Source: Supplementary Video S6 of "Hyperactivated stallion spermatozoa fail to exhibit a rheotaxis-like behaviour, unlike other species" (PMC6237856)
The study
The authors place stallion sperm in a microfluidic channel with a controlled fluid flow and test how flow velocity, medium viscosity and hyperactivation (a vigorous, asymmetrical type of tail beating) affect how the sperm swim. Human and ram sperm are used for comparison.

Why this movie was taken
It belongs to the hyperactivation experiment. Frozen-thawed stallion sperm were incubated for 15 min with 5 mM procaine, used to induce hyperactivation, and then pre-loaded into the channel. Untreated and fresh samples were filmed separately. There is a single panel with no fluorescent marker; the sperm are unstained. The printed arrow gives the flow direction, left to right. The stated flow velocity for this experiment is 20 µm/s, in medium of 0.9 cP. The channel is 800 µm wide and 20 µm deep; sperm in the channel were assessed at 200X on an inverted microscope. The bright band along the bottom is not labelled. No clock or scale bar is printed, and the frame interval is not stated.

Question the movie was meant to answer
How do procaine-treated, frozen-thawed stallion sperm move and orient relative to the flow in the channel?

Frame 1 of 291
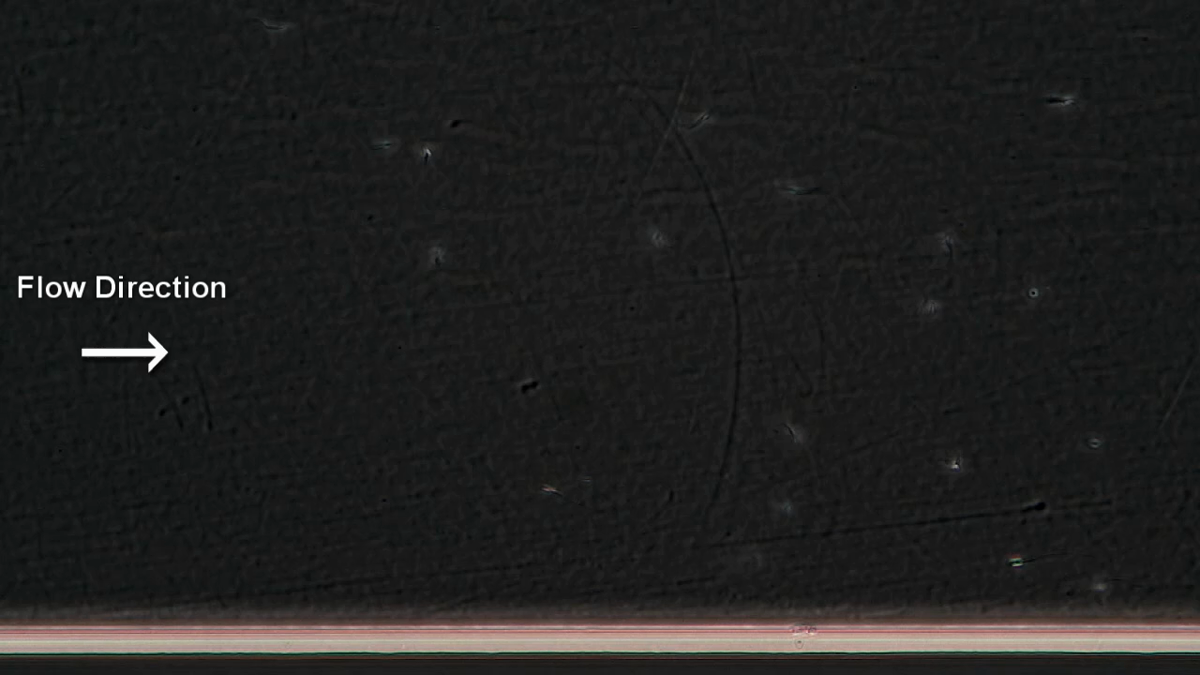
The system is a sparse population of stallion sperm swimming against, across or with a slow stream in a shallow channel. Each sperm has a flattened head, a mitochondria-rich midpiece and a flagellum whose dynein motors slide microtubules to make the bending wave. In other studies, sperm near a surface often turn upstream (rheotaxis): the head stays close to the wall while the tail reaches into faster fluid, so shear swings the cell around like a weathervane. A steady, fairly symmetrical beat then carries it forward. Hyperactivation, normally linked to calcium entry through CatSper channels, makes the bends deeper and more lopsided, so cells tend to thrash or circle. Procaine is used here to induce that beat, and the test is whether such sperm can still orient and advance against 20 µm/s flow. Freezing and thawing probably leaves some cells damaged or immotile.

At the start, the sperm lie scattered and apart, with no shared heading evident. A few appear elongated roughly along the flow axis, while others are compact with fuzzy flares, perhaps beating tails or cells out of focus. The small rings could be heads seen end-on, round cells or particles. The band below is probably the channel's side wall. One still cannot show motility, hyperactivation or rheotaxis.

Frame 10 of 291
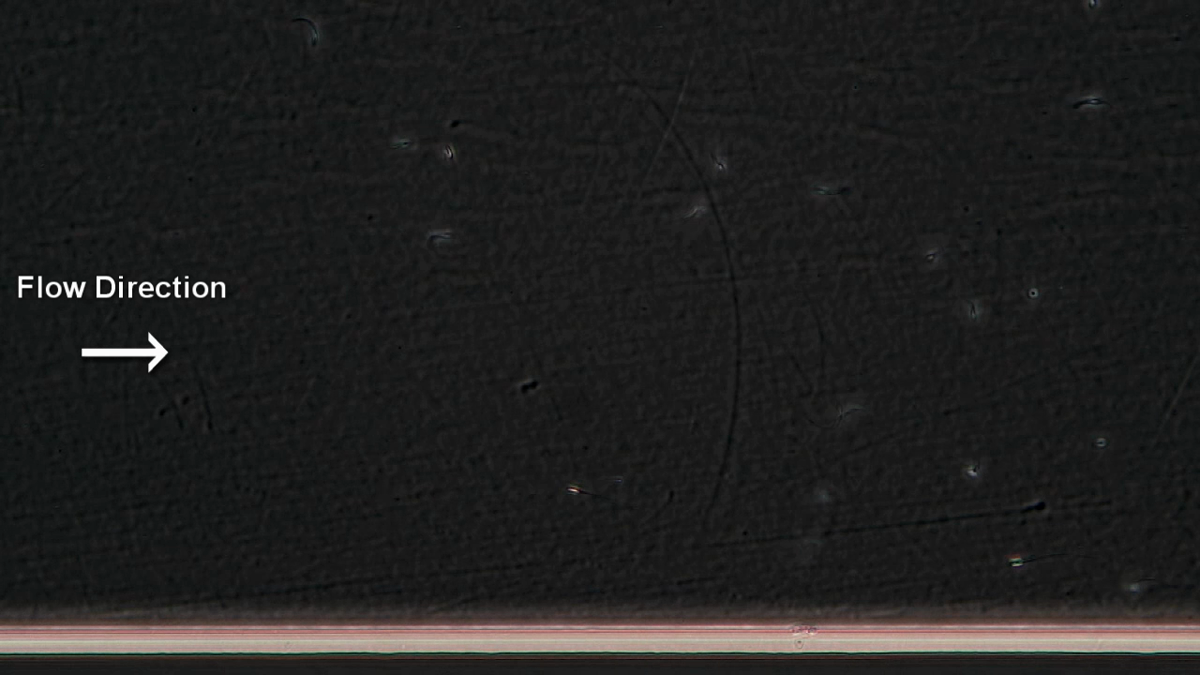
Most of the sperm are being carried downstream, but several in mid-channel are beating hard enough to bend their own paths. In one, the tail is thrown into a wide loop on one side, then the head swings out and is pulled back every four or five frames while the whole cell shifts toward the side wall. Repeated recoil at that pace is active flagellar bending rather than tumbling, although one cannot assign it to procaine without an untreated comparison. Displacements differ widely; swimming contributes, but so would depth, since flow is faster at mid-channel than near the floor or roof. One sperm upstream of the fixed ring ends slightly upstream of its start while curving toward the side wall, so this is the start of a turn rather than a straight swim against the stream.

Other sperm drift with little change in shape and may be weakly motile or dead. One near the side wall stays put with its tail pointing downstream, probably stuck by its head and aligned passively, so orientation alone does not prove rheotaxis. One small ring is fixed and another barely moves, making active swimmers unlikely there.

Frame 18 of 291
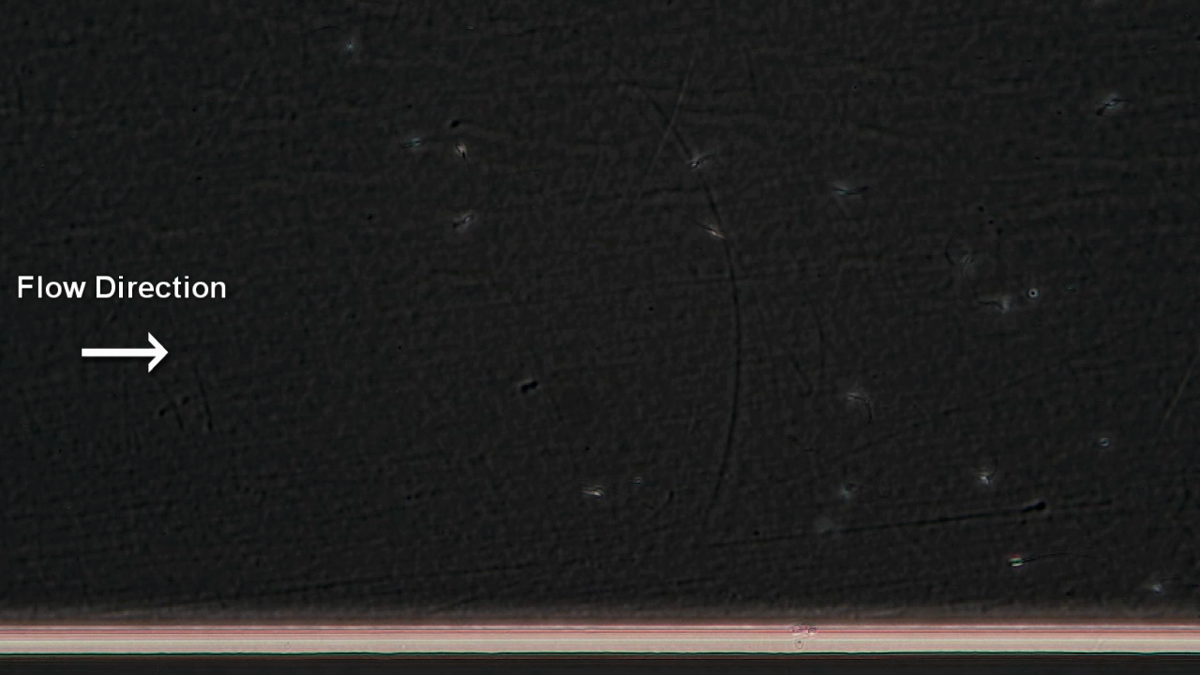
The sperm are still losing ground to the stream, and several spend their beat on turning rather than advancing. In the mid-channel group three cells have already swung their course through roughly a third to nearly half of a circle since the start. The one at the upstream edge of the group is on an upstream arc, ending upstream by a back-and-forth path because its head swings with each beat; the one upstream of the group curves away from the side wall and then downstream. Both turn clockwise as viewed. The cell just upstream of the fixed ring turns the other way, running downstream on the side of its arc nearer the wall. One-sided bending would give such steady torque, so hyperactivated motion is likely; shear would not turn neighbours in opposite senses in the same stream.

Upstream displacement in one of these cells is therefore part of a turn and not evidence that propulsion outpaces the flow.

Other sperm travel downstream by very different amounts, some with steady elongated outlines. Depth, heading and motility probably all contribute. The sperm beside the side wall keeps its place and downstream-trailing tail, supporting attachment. No shared upstream heading has emerged.

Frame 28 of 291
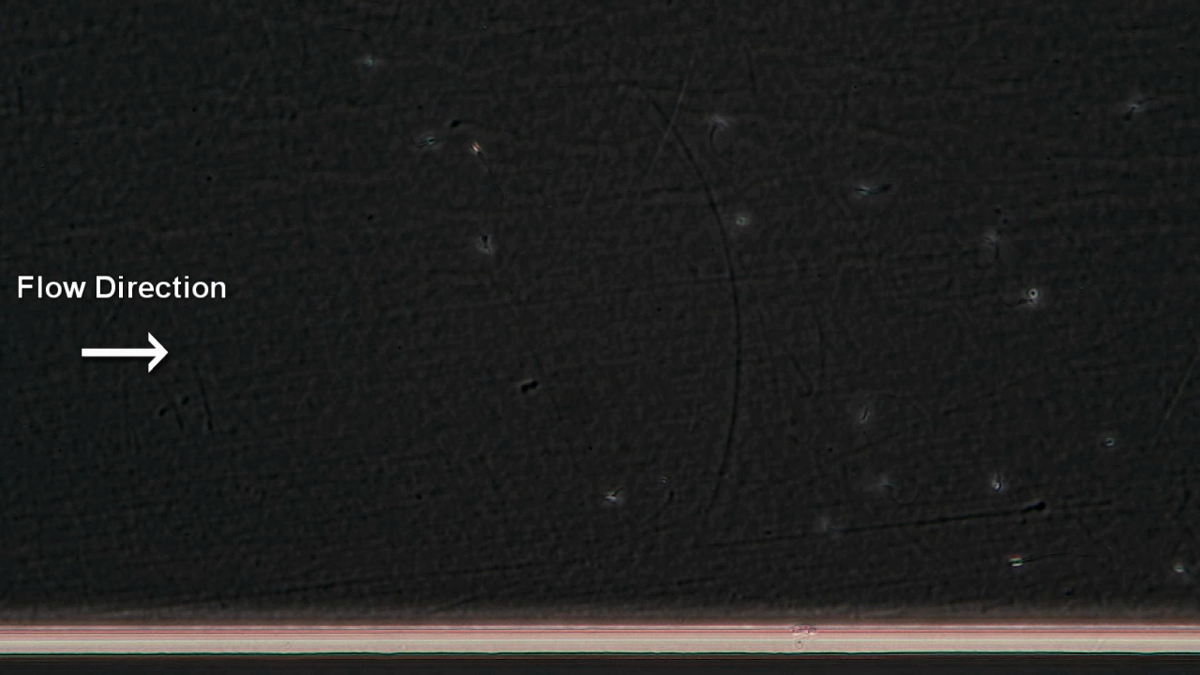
The sperm continue to be swept downstream while some flagella bend almost into loops and their owners pass half a circle. Three sperm in the mid-channel group show their tails as near-circular arcs on one side of the head. In the cell at the upstream edge of the group the arc re-forms several times, always on the inside of its turn, with compact phases between. Deep, one-sided bends that recur this way are actively made; a coiled or damaged tail tumbling in shear would not keep opening and closing.

Their courses follow from the bends. The clockwise cell upstream of the group has rounded the far side of its arc and heads back toward the side wall, losing some ground. The counterclockwise cell near the fixed ring veers away from the wall as it drifts. A neighbour keeps its stiff, elongated outline along the flow, tail downstream, yet is also carried downstream: alignment alone does not hold it against the stream.

One sperm now overlaps the fixed ring, either touching it or passing at another depth. A different small ring drifts only a little, probably passively and close to a surface. No sperm I can follow ends upstream.

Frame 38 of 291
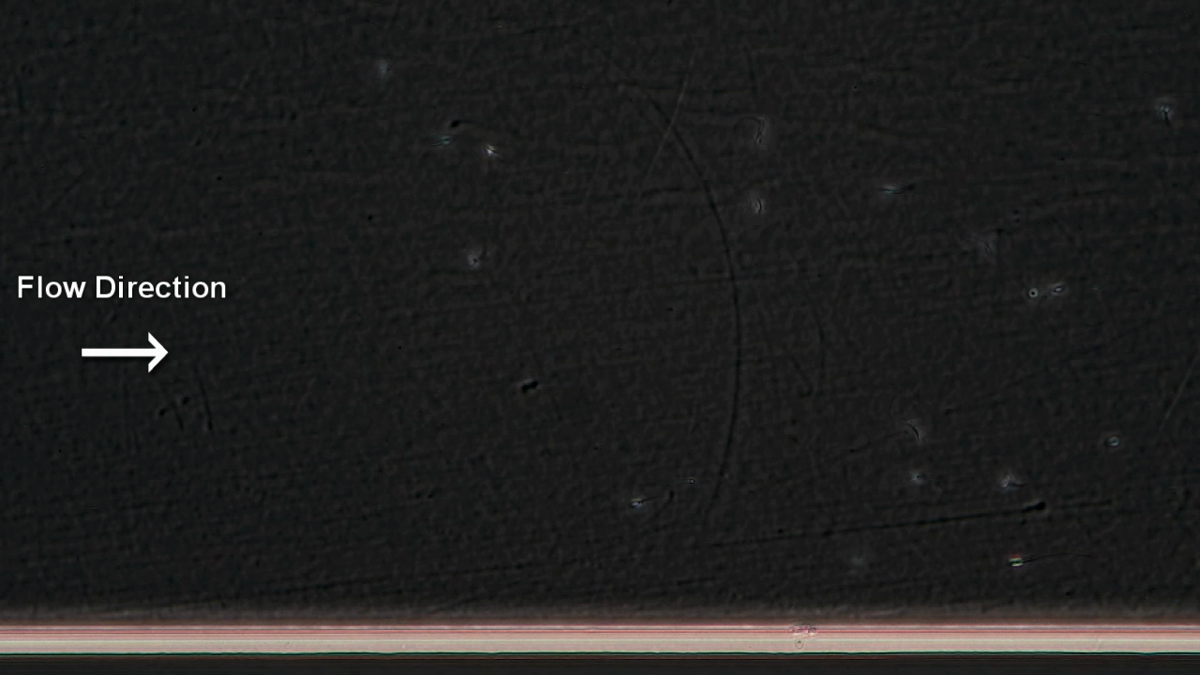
The stream still carries most sperm downstream, while three mid-channel sperm close, or nearly close, their first full circle. The cell upstream of the group edges upstream and toward the side wall on the returning leg of a clockwise loop. The one beside the fixed ring also moves upstream, but on the far side of a counterclockwise loop, turning from across the flow to nearly along it. The cell at the group's upstream edge runs downstream on the part of its loop away from the wall. Each loop is narrower than a sperm is long and takes about 35 to 45 frames, so these brief gains are phases of circling and not rheotaxis.

The circles follow from the beat: one tail loops out, collapses to a compact outline and loops again on the same side. In other studies, a highly asymmetric beat likewise drives bull sperm into tight circles (PMC13187331). A neighbour changes from a dot to a straight rod to a short arc, probably tipping from end-on to flat.

The sperm that overlapped the fixed ring has moved off downstream, so any contact was brief. The elongated, flow-aligned cell keeps its pose yet still drifts.

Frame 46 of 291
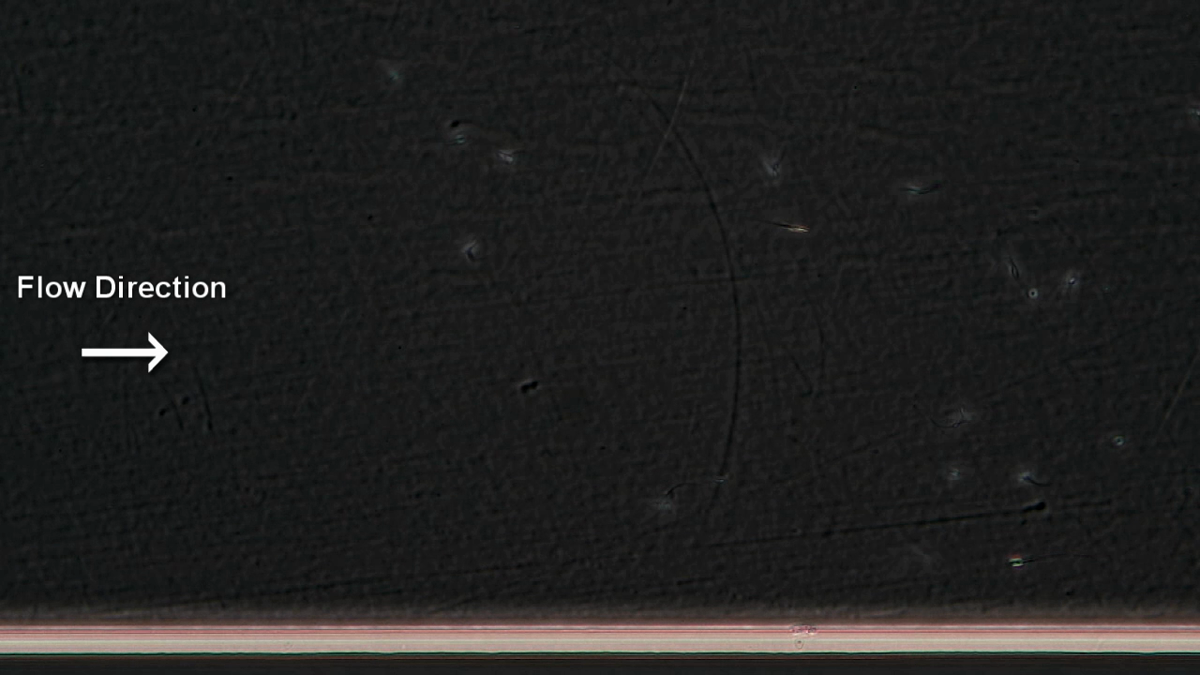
The sperm still travel mainly downstream, and one cell now points with the flow. In the mid-channel group it goes from a short arc across the stream to a compact, bright outline, then a hook, and finally a straight rod with its bright end, probably the head, downstream and its tail behind. This is the opposite of upstream rheotaxis and is probably one phase of its turning. Its nearest neighbour moves more toward the side wall than downstream: it has begun its second clockwise loop and is on the leg that runs wallward.

The cell upstream of the group finishes its first loop, holding its place while it edges away from the side wall, as a clockwise circle requires. The counterclockwise cell beside the fixed ring meanwhile runs downstream on its wallward side, so the ground it gained is lost again. Just past the ring, another sperm swings from along the flow to across it and partly back while drifting little, consistent with vigorous lateral beating.

Two sperm nearer the wall travel farthest, on the downstream legs of their own counterclockwise loops; they are probably in faster fluid.

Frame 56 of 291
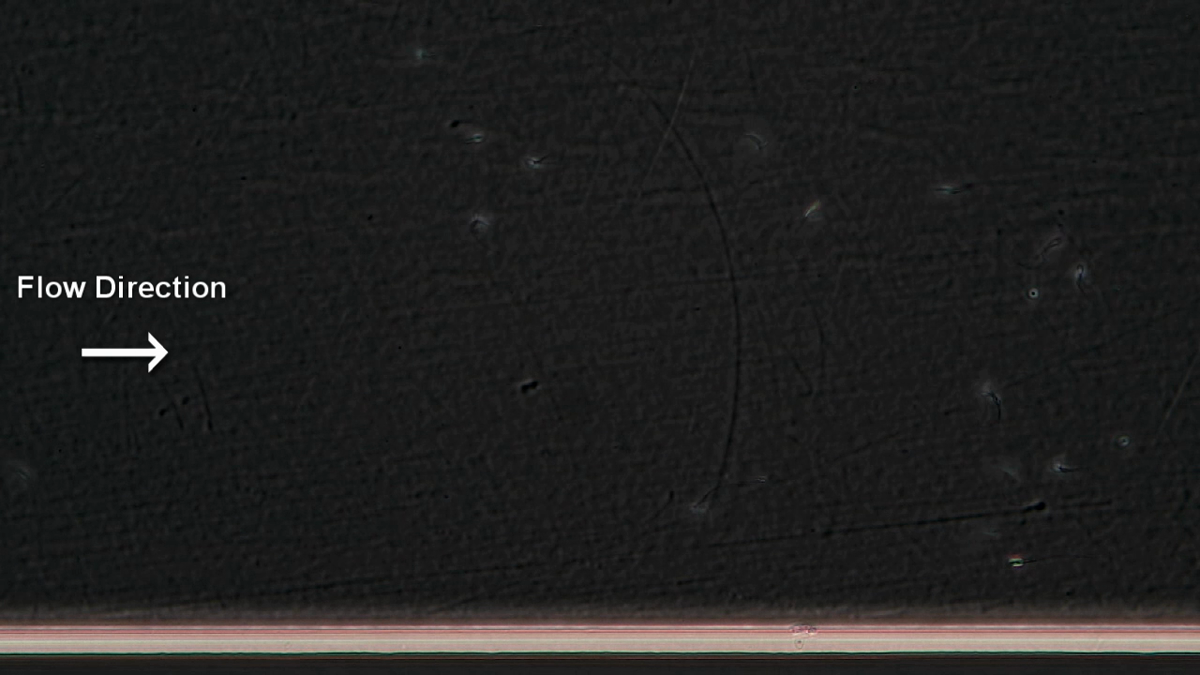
The flow still carries most sperm downstream, but one cell at the upstream edge of the mid-channel group gains ground against it, on the upstream leg of its second clockwise loop. Its path is jerky because each beat throws the head outward and back; midway its tail curls into a loop, and it ends moving away from the side wall as the circle turns on. One-sided beating carries it round, so the gain should not be read as a steady upstream swim.

Its neighbour, just seen pointing downstream, loses that pose almost at once, becoming compact, then ring-like, then an oblique rod. The earlier alignment was therefore transient, one phase of turning or rolling.

The sperm beside the fixed ring makes a wide tail loop, changes outline and curls again, well into its second counterclockwise lap. A cell nearer the side wall goes from a loop to a hook lying across the stream as it reaches the slow, off-wall turning point of its path. Both keep being carried down. The steady, flow-aligned cell shows no bending and drifts more slowly than a faint free ring near the side wall, so it is probably immotile, in slightly slower fluid.

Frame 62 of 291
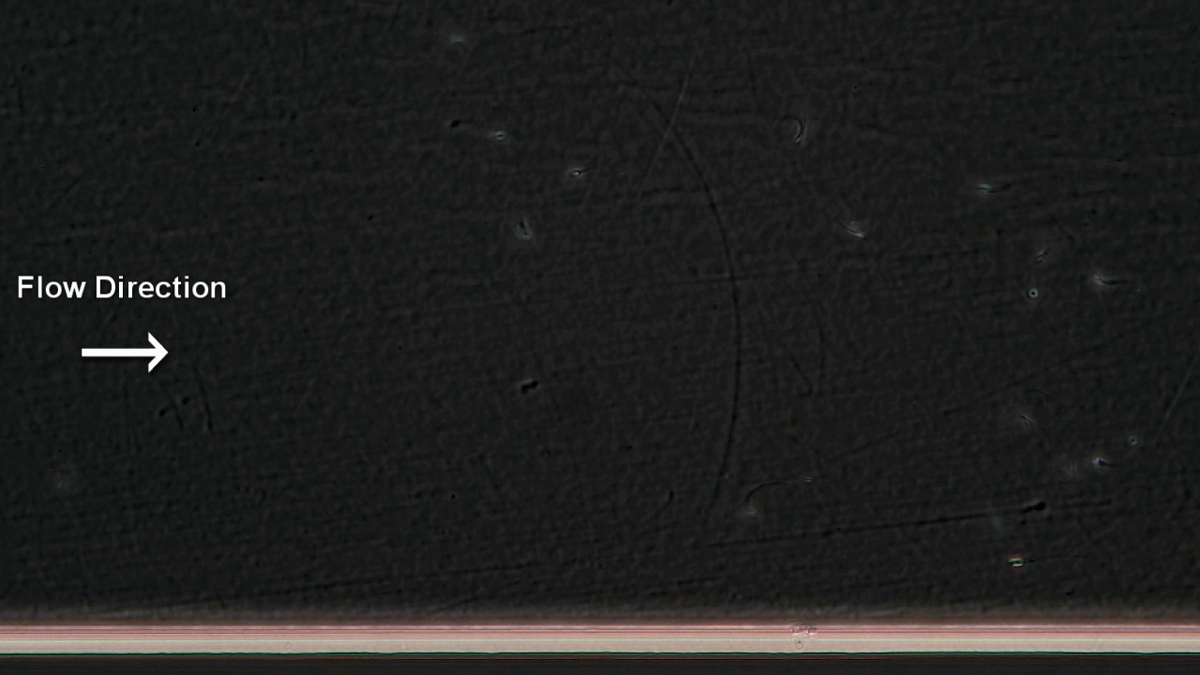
The sperm that gained ground over the last interval now loses it, as its clockwise loop carries it round the side away from the wall and downstream, its faint arc tightening almost into a ring. Drift roughly doubles here for separate, passive-looking cells and rings, yet the circling sperm also turn faster per frame by up to about the same factor. Flow alone would not speed up their beats, so wider spacing between frames is the likelier cause than a surge of the stream or a shared loss of thrust.

The sperm beside the fixed ring completes its second counterclockwise lap and is again on the upstream leg, ending slightly upstream while its tail goes from loop to hook to oblique rod. Its beat offsets the flow only while it faces that way. Its neighbour swings from across the stream to lie along it, tail trailing downstream, yet still drifts; this brief upstream-facing pose could be active or shear-driven.

The steady aligned sperm moves nearly as far as a free small ring, so it contributes little net propulsion, unless the two lie at different depths.

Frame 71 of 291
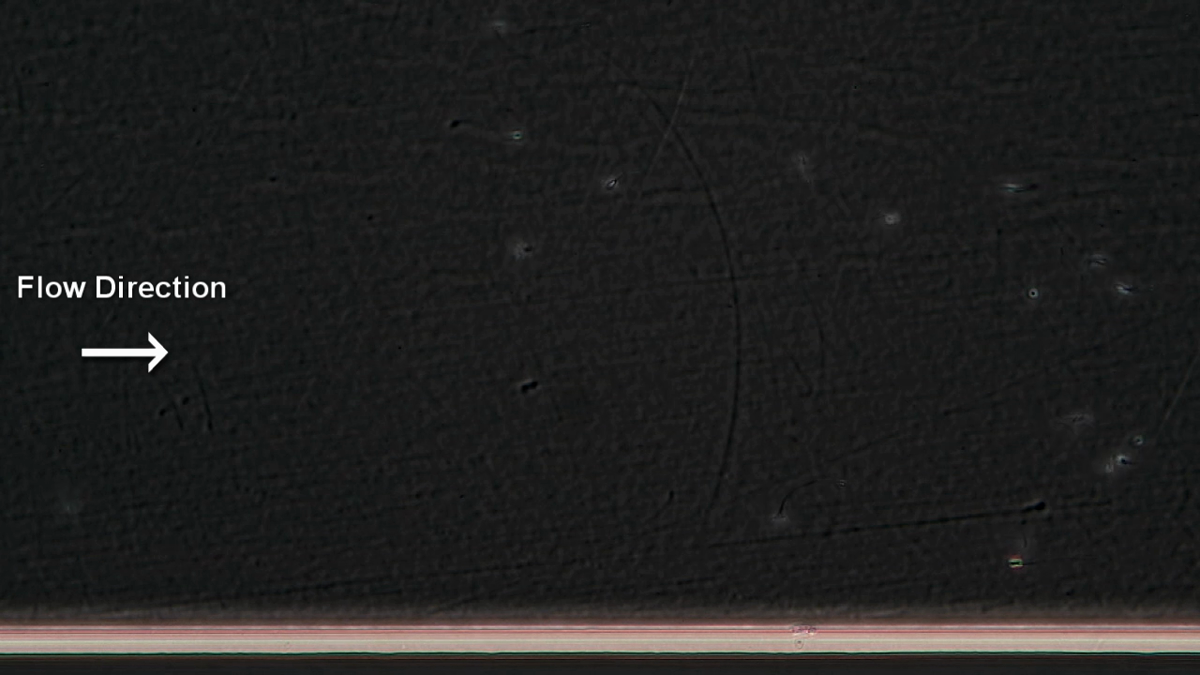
The sperm keep turning without making lasting headway, and the one beside the fixed ring, previously holding against the stream, now slips downstream as its counterclockwise loop carries it round the side nearer the wall. Its tail sweeps from an oblique rod into an arc and then across the stream; it ends near the flow axis about half a lap further on. The upstream gain and this loss are two halves of the same circle.

The sperm at the upstream edge of the mid-channel group drifts, then recovers part of the way, ending closer to the side wall on the wallward leg of its clockwise loop. The formerly ring-shaped one shifts wallward, then veers away from the wall; it slows but gains no ground.

Farther downstream, a sperm opens a wide tail loop, then flattens along the flow, and travels among the farthest, on the downstream leg of its own loop. A small ring near it hardly moves, while the faint ring by the side wall travels several times faster, so such rings, probably at different depths, are poor calibrators of passive drift.

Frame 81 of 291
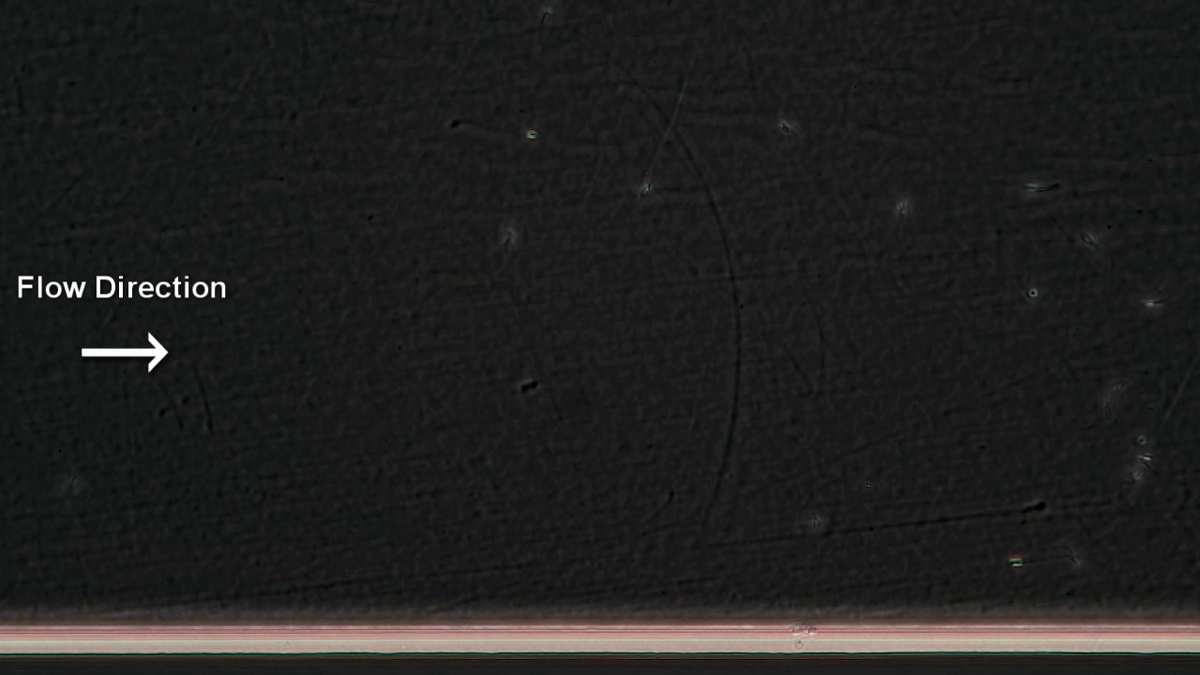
The sperm show their own propulsion most clearly as sideways movement this time. Free small rings slide almost straight along the flow, while several sperm shift across it, many away from the side wall, because they are on the outward legs of circles.

One sperm midway between the upstream and downstream groups moves strongly away from the wall and upstream in jumps, with a late partial slip back: it is rounding the upstream side of its third clockwise loop, its head thrown out at each beat. Just past the fixed ring, two neighbours behave differently. One throws its tail into a wide one-sided loop, swings nearly transverse, then turns oblique, finishing about its third counterclockwise lap without net drift; the other stays roughly along the flow yet drifts downstream and wallward. The long-tracked aligned sperm, with no visible bending, also loses ground. A circling cell can therefore hold its place for part of a lap, while alignment does not ensure it.

Nearer the wall, another sperm sweeps its tail through a broad arc, a hook and an arc again while still drifting, so the repeated bending yields little progress. Sustained rheotaxis remains unsupported.

